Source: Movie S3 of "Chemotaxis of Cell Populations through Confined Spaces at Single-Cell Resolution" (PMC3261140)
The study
The authors build a PDMS microfluidic chamber in which cells are seeded on one side of an array of parallel microchannels (3 to 50 µm wide, 10 µm high, typically 200 µm long), with a chemoattractant source on the other side. They use it to study how cells migrate in confined spaces.

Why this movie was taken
It tests live fluorescence imaging inside the device. The cells are human osteosarcoma (HOS) cells. Left panel: GFP-actin (green, reports actin) on a dark background. Right panel: RFP-Golgi (red, reports the Golgi) over a grey transmitted-light image in which the microchannels run vertically. The two panels are separate labels and appear to be separate fields. The clock, printed on the left panel, reads 00:00 to 04:20, apparently hours:minutes, about 10 min per frame; whether it also applies to the right panel is not stated. Channel width, coating, scale and gradient direction are not given for this movie.

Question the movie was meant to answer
Can actin and the Golgi be followed in live HOS cells in the device, and where is each signal within the cells over time?

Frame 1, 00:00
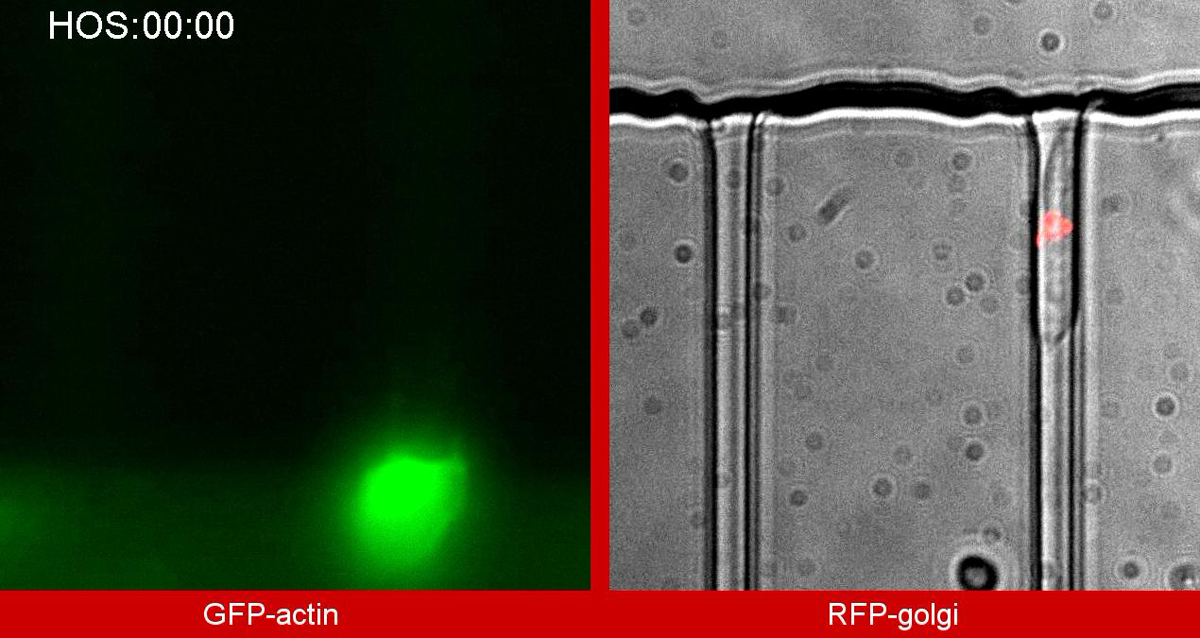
Human osteosarcoma cells crawl by assembling actin filaments at the front, which push the membrane forward, while myosin pulls on actin to bring up the rear. The Golgi, usually gathered beside the centrosome, sorts membrane and adhesion proteins for delivery to the surface; in many migrating cells it faces the front, though confinement can change that. Here the microchannels force cells to squeeze into narrow, straight paths, and the experiment asks whether GFP-actin and RFP-Golgi can be followed as they do.

At the start, the two labelled cells are in different states. The GFP-actin cell is compact and still outside the channels, probably pressed against the barrier wall, since its far side is flat with a small pointed corner that may be an early protrusion. GFP-actin includes unassembled actin as well as filaments, and the signal is saturated and blurred, so cortex and stress fibres cannot be separated.

The RFP-Golgi cell already lies inside a channel, moulded into a long body that fills its width and ends in a blunt, rounded tip deeper in. Its Golgi is one compact cluster near mid-length, so it is not dispersed by confinement. Which end leads cannot be told yet.

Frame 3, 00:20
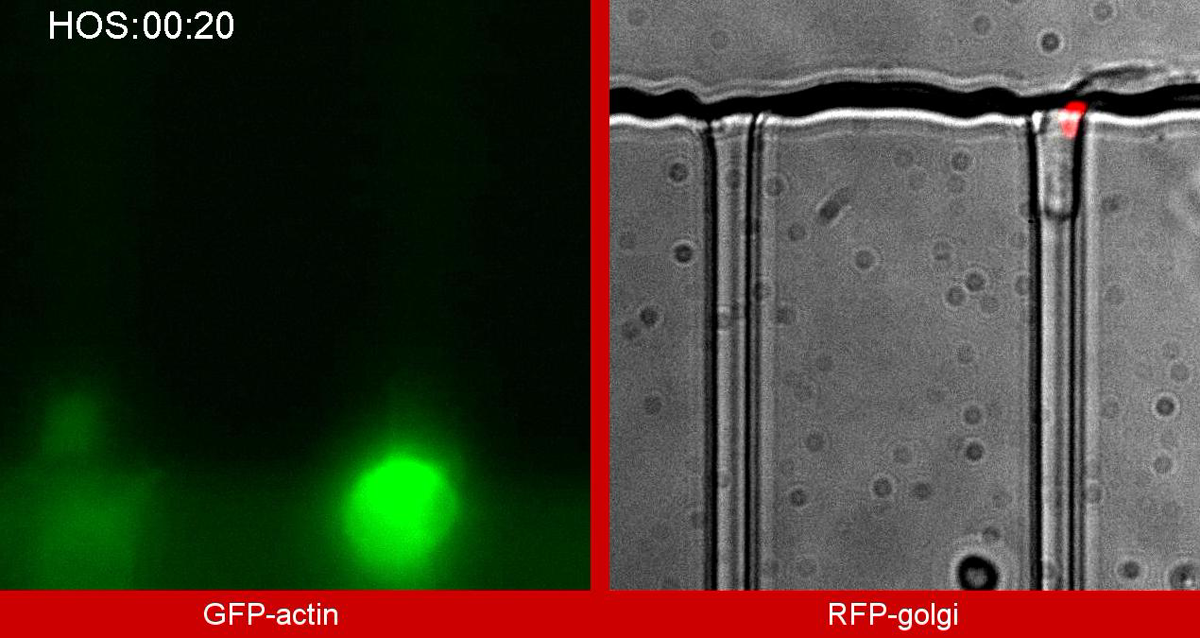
The RFP-Golgi cell is leaving its channel for the open chamber, so the blunt tip deeper in the channel is its rear. That rear and the Golgi shift toward the mouth in both 10-minute steps, and a thin edge, probably the cell's leading sheet, now spreads beyond the mouth and bends along the barrier wall, on the side away from the neighbouring channel. Actin assembly probably drives this spreading while myosin contraction brings up the rear; neither is labelled here. The Golgi stays compact as it reaches the corner of the mouth on that same side, keeping well ahead of the rear, so it travels with the cell body rather than trailing at the back.

The bright GFP-actin cell has rounded up and lost its pointed corner, so that corner was not a lasting protrusion into a channel. A dimmer neighbour has moved up to the barrier, and a narrow patch of actin signal now lies beyond it, probably a protrusion entering another channel. The gap behind the patch may be optical shadowing by the wall.

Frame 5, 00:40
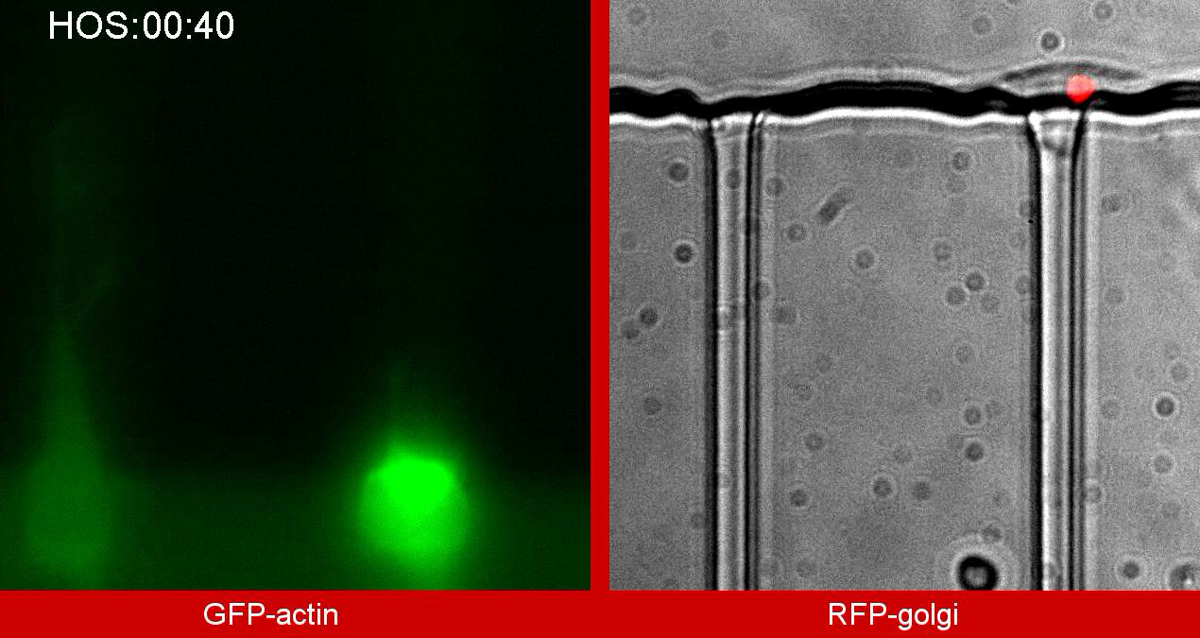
The RFP-Golgi cell has almost finished leaving its channel and is already changing direction. The sheet it first spread away from the neighbouring channel draws back by 00:30 into a dome over the mouth, and by 00:40 the body flattens along the wall on both sides, now reaching toward that neighbour. Its rear advances in both steps into the flared mouth. Probably myosin contraction and release of rear adhesions let the tail follow while a new front competes with the first one. The Golgi cleared the exit before the rear, changing from elongated to irregular to a rounded cluster. It probably deformed with the crowded cytoplasm at the mouth and stayed together, perhaps held by microtubules near the centrosome.

The dim GFP-actin cell now sends a long, tapering protrusion into its channel, with faint branching strands toward the tip, while its body narrows behind. The signal is now continuous across the barrier, so a fixed wall shadow no longer explains the earlier gap well. The bright cell concentrates signal on its barrier-facing side and regains a small point, perhaps probing a channel; the faint streak beyond could be scattered light.

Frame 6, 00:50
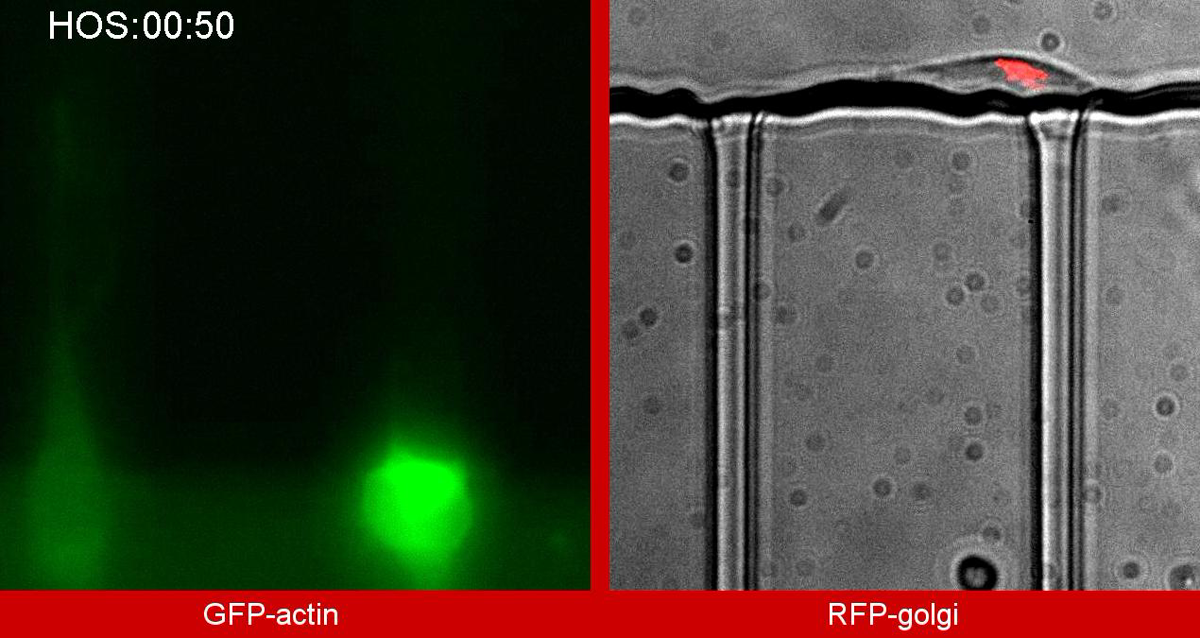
The RFP-Golgi cell has swung sideways and is now moving along the barrier wall toward the neighbouring channel's mouth. Its body extends on that side, draws in on the other and thickens into a low triangle against the wall. The curved rear outline in the flared mouth has shrunk to a shallow remnant, so the tail is nearly or fully out. The cell probably repolarised once the channel walls no longer set its direction, with the wall now guiding it; a chemical cue cannot be judged without the gradient direction.

The Golgi moves the same way and opens from a rounded spot into a ragged, elongated but still connected ribbon. Release from crowding at the corner probably let it spread as the cell body shifted, although rotation or a focus change could contribute.

The dim GFP-actin cell keeps its long channel protrusion. The bright cell stays outside, its actin signal still strongest toward the barrier, where small corners suggest continued probing without entry.

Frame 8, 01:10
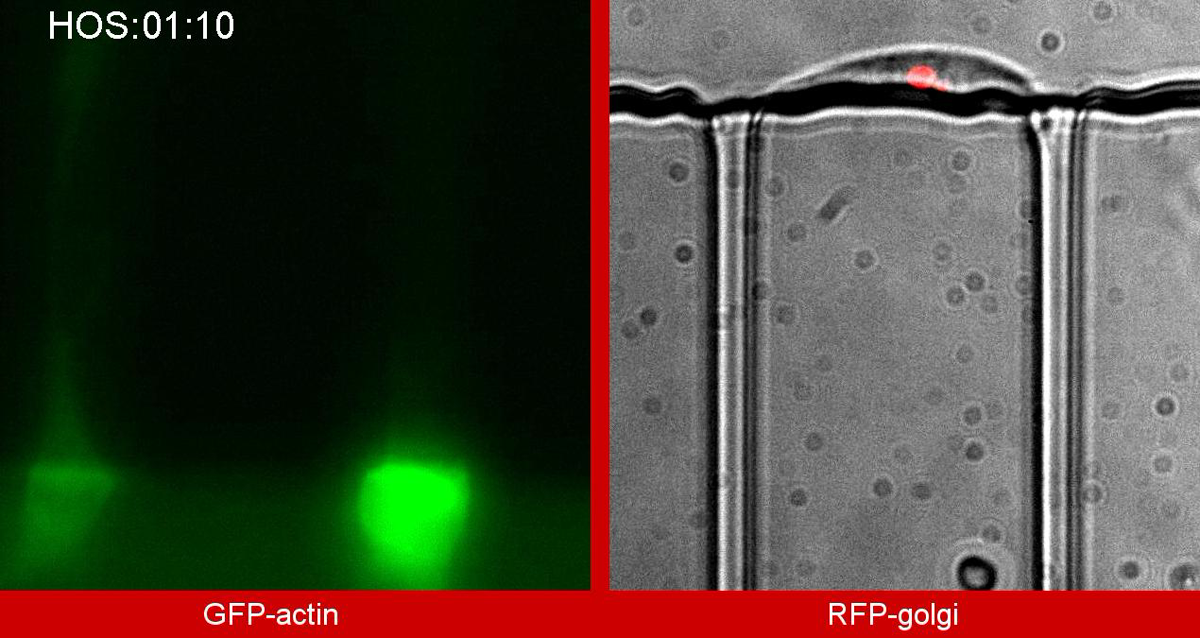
The RFP-Golgi cell keeps crawling along the barrier wall. Its leading end advances farther than its rear, so the body stretches into a long, low dome whose tip nears the neighbouring mouth. A curved cell edge sat deeper in the flared mouth at 01:00, then disappeared by 01:10, leaving a small dark spot. The tail was therefore not fully out at 00:50, or the cell briefly pushed back in; release of this last hold probably completed the turn.

The Golgi moves steadily with the cell and recompacts from a ragged ribbon into a rounded cluster with a short trailing tail. It now lies near mid-cell, not at the front, so Golgi forward placement is not evident during this sideways crawl. Microtubule motors may be regathering it, although rotation could also change its outline.

The dim GFP-actin cell keeps pushing its front deeper while its body stays outside. By 01:00 the protrusion reaches past the edge of view, with a brighter segment far inside that persists at 01:10, while its base dims and thins. The body gains a straight actin-rich edge against the barrier, so it is probably held at the mouth, perhaps by the bulk that must still squeeze in. The bright cell flattens against the barrier without entering.

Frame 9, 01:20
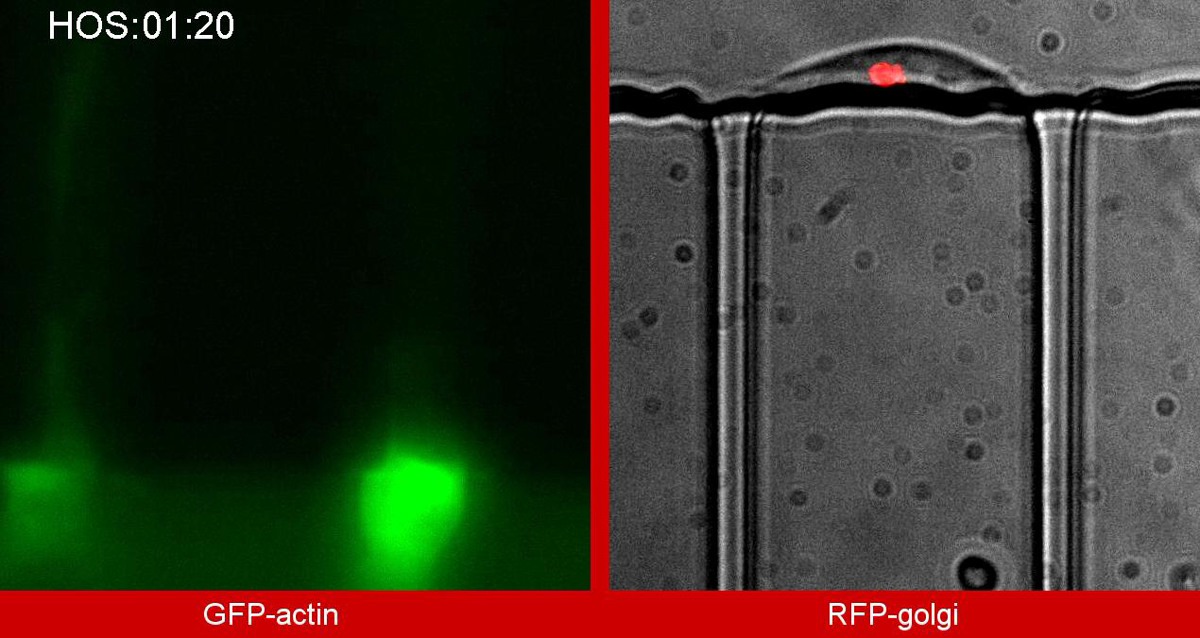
The RFP-Golgi cell now brings up its rear while its front nearly pauses. The trailing edge draws in along the barrier wall, the leading tip barely changes, and the body becomes a shorter, slightly taller dome. Probably myosin contraction and adhesion release are catching up with the earlier extension. The dark spot left in the old channel's mouth has gone, consistent with loss of the last tail remnant, although it could have been debris.

The Golgi moves farther than either cell edge, from slightly behind mid-cell to slightly ahead of it, so it is repositioning inside the cell and not just being carried along. Its short tail draws into a compact, lobed cluster. Microtubule motors pulling on the centrosome or cytoplasmic flow could do this; one step does not establish lasting forward polarity.

The dim GFP-actin cell's body slides sideways along the barrier, away from the bright cell, while its channel protrusion thins at the base. The far part of the protrusion still reaches past the edge of view and is only slightly dimmer, so the cell keeps its deep front even as its body shifts outside. The bright cell narrows at its far side but still does not enter.

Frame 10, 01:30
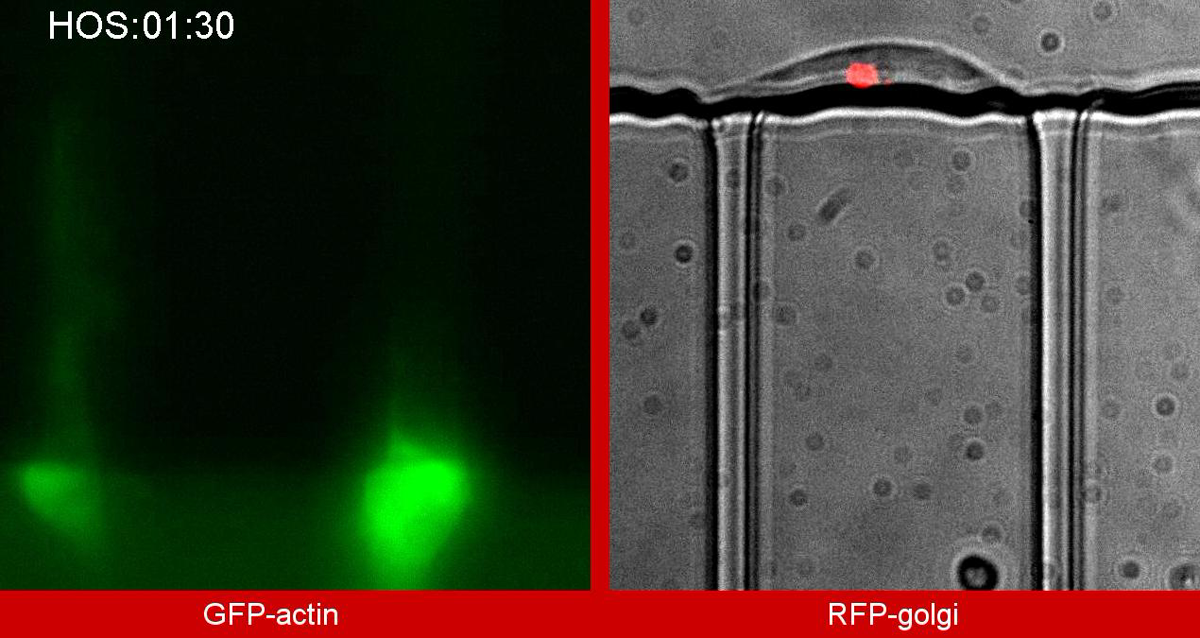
The RFP-Golgi cell has resumed extending at its front, so the pause at 01:20 was brief. Its thin leading edge reaches the near corner of the neighbouring mouth while the rear draws in less, lengthening the body along the wall. This fits a cycle of actin-driven extension followed by rear retraction, though neither actin nor myosin is labelled here.

The Golgi keeps pace with the front and remains slightly ahead of mid-cell, supporting modest forward placement for a second frame. Its main mass is rounder, with tiny specks behind it that could be lagging Golgi fragments or thin, out-of-focus connections.

The dim GFP-actin cell shifts back toward the bright cell and gathers signal at the barrier. Its deep front drops back into view while the middle of the channel strand widens and brightens to more than double its excess over background. The cell may be drawing the tip back as it moves actin and cytoplasm into the strand, though a focus change could contribute. The bright cell pushes a small point just past the barrier line, probably another probe, but its body stays outside.

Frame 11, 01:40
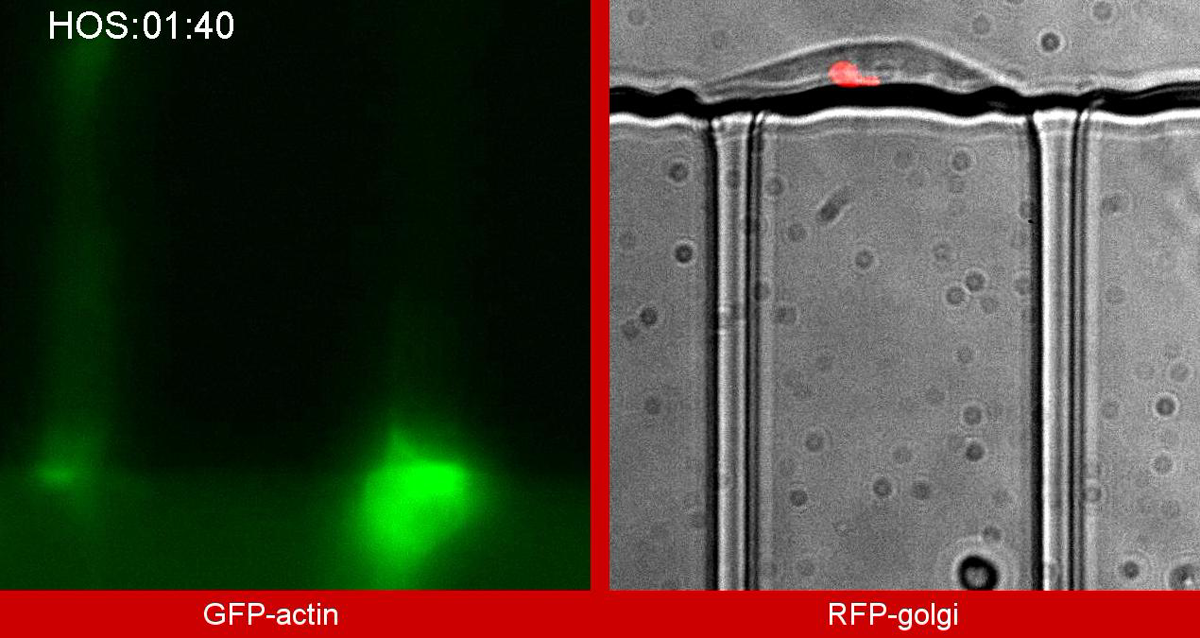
The dim GFP-actin cell appears to be pulling its body into the channel. Most of its actin-rich mass outside the barrier has gone, leaving a small bright patch at the mouth and a faint taper behind, while signal in the channel has become broader and more continuous, with a brighter region far inside, beyond where the tip lay at 01:30. Probably the long protrusion gripped the channel and myosin contraction drew the body after it. Spreading along the channel, partly out of focus, could explain why the signal there stays dim, but without an outline of the cell, complete entry is unproven. The bright cell remains outside, with actin concentrated along the barrier and a persistent small probe beyond it.

The RFP-Golgi cell thickens forward over the thin sheet it had already laid against the wall, while its rear barely moves. The main Golgi mass advances by about as much as the body's centre, trailing a connected tail. The specks at 01:30 were therefore more likely parts of a thin ribbon than detached fragments. Cytoplasm flowing into the front probably carries the main mass ahead of its tail, perhaps with help from microtubule motors.

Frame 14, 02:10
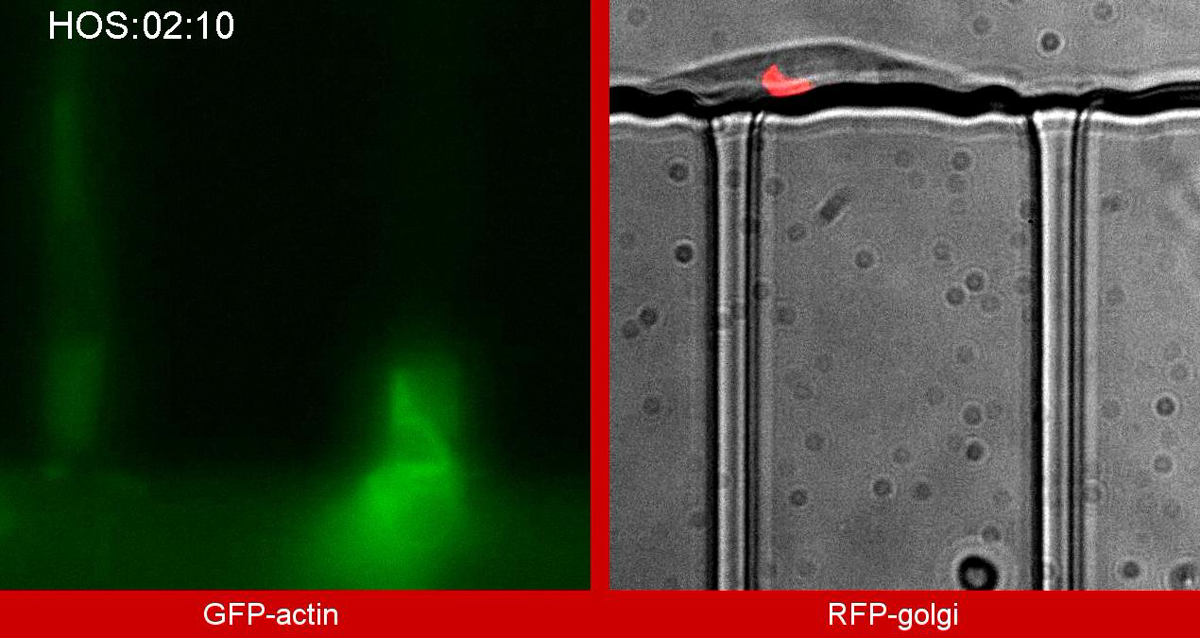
The bright GFP-actin cell has turned its persistent probe into a real channel protrusion. The small spike barely changed until 02:00, then within one 10-minute step the protrusion became two to three times longer. Fainter signal fills the channel from wall to wall up to a blunt front, and inside it an actin-rich wedge runs along one wall, bounded by an oblique line from its tip to the opposite corner of the mouth. Because signal continues beyond it, the line is not the cell's outer edge; it may be a contractile bundle or a step between thick and thin parts. Actin assembly probably drives the advance. The body outside loses its bright barrier-facing cap and dims, probably as it thins and spreads, though focus or bleaching could add to this.

The dim GFP-actin cell loses its patch at the mouth by 01:50 and keeps a block of signal just inside, which strengthens the case for entry.

The RFP-Golgi cell crawls across the neighbouring mouth without turning in, its front and rear advancing together, so contact with an opening is not enough to redirect it. Its Golgi stays slightly ahead of mid-cell, rounding up and then becoming a wedge; a speck behind it at 02:00 disappears, leaving open whether fragments briefly detach.

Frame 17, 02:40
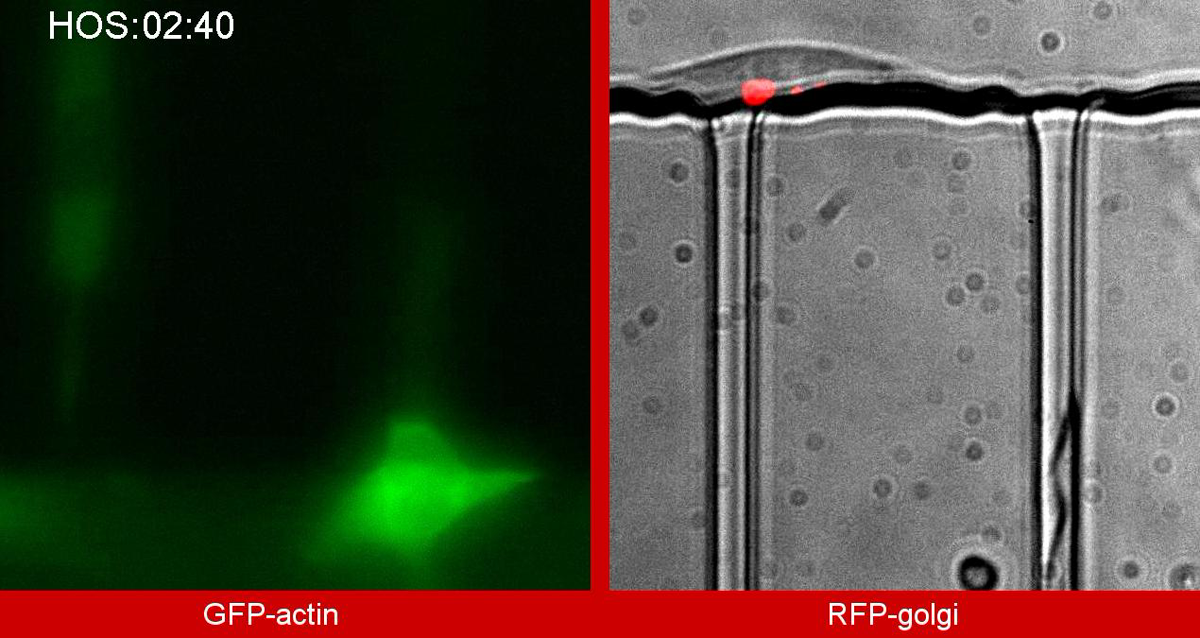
The bright GFP-actin cell has withdrawn most of its channel protrusion and is now extending sideways along the barrier. The protrusion lengthened until 02:20 while the body tightened at the mouth. Within the next 10 minutes its thick part collapsed to a short stub as a pointed arm grew along the wall, lengthening again by 02:40. A dim, narrower strand still runs up the channel, at least as deep as the earlier front, so the cell has probably thinned this front without giving it up. The thick part may have lost grip or been outcompeted for actin and membrane by the new front.

The dim GFP-actin cell now moves deeper, its blunt rear leaving the mouth and drawing out a thinning tail, which strongly supports full entry. A duller zone lies just ahead of its bright rear block and moves with it, probably the nucleus.

The RFP-Golgi cell draws in its rear while its front stays nearly still. The main Golgi mass advances and rounds up, leaving specks that persist for two frames, so small fragments or very thin ribbons are being left behind. In the channel it vacated, a dark, unlabelled outline advances toward the mouth from 02:20, probably another cell's front.

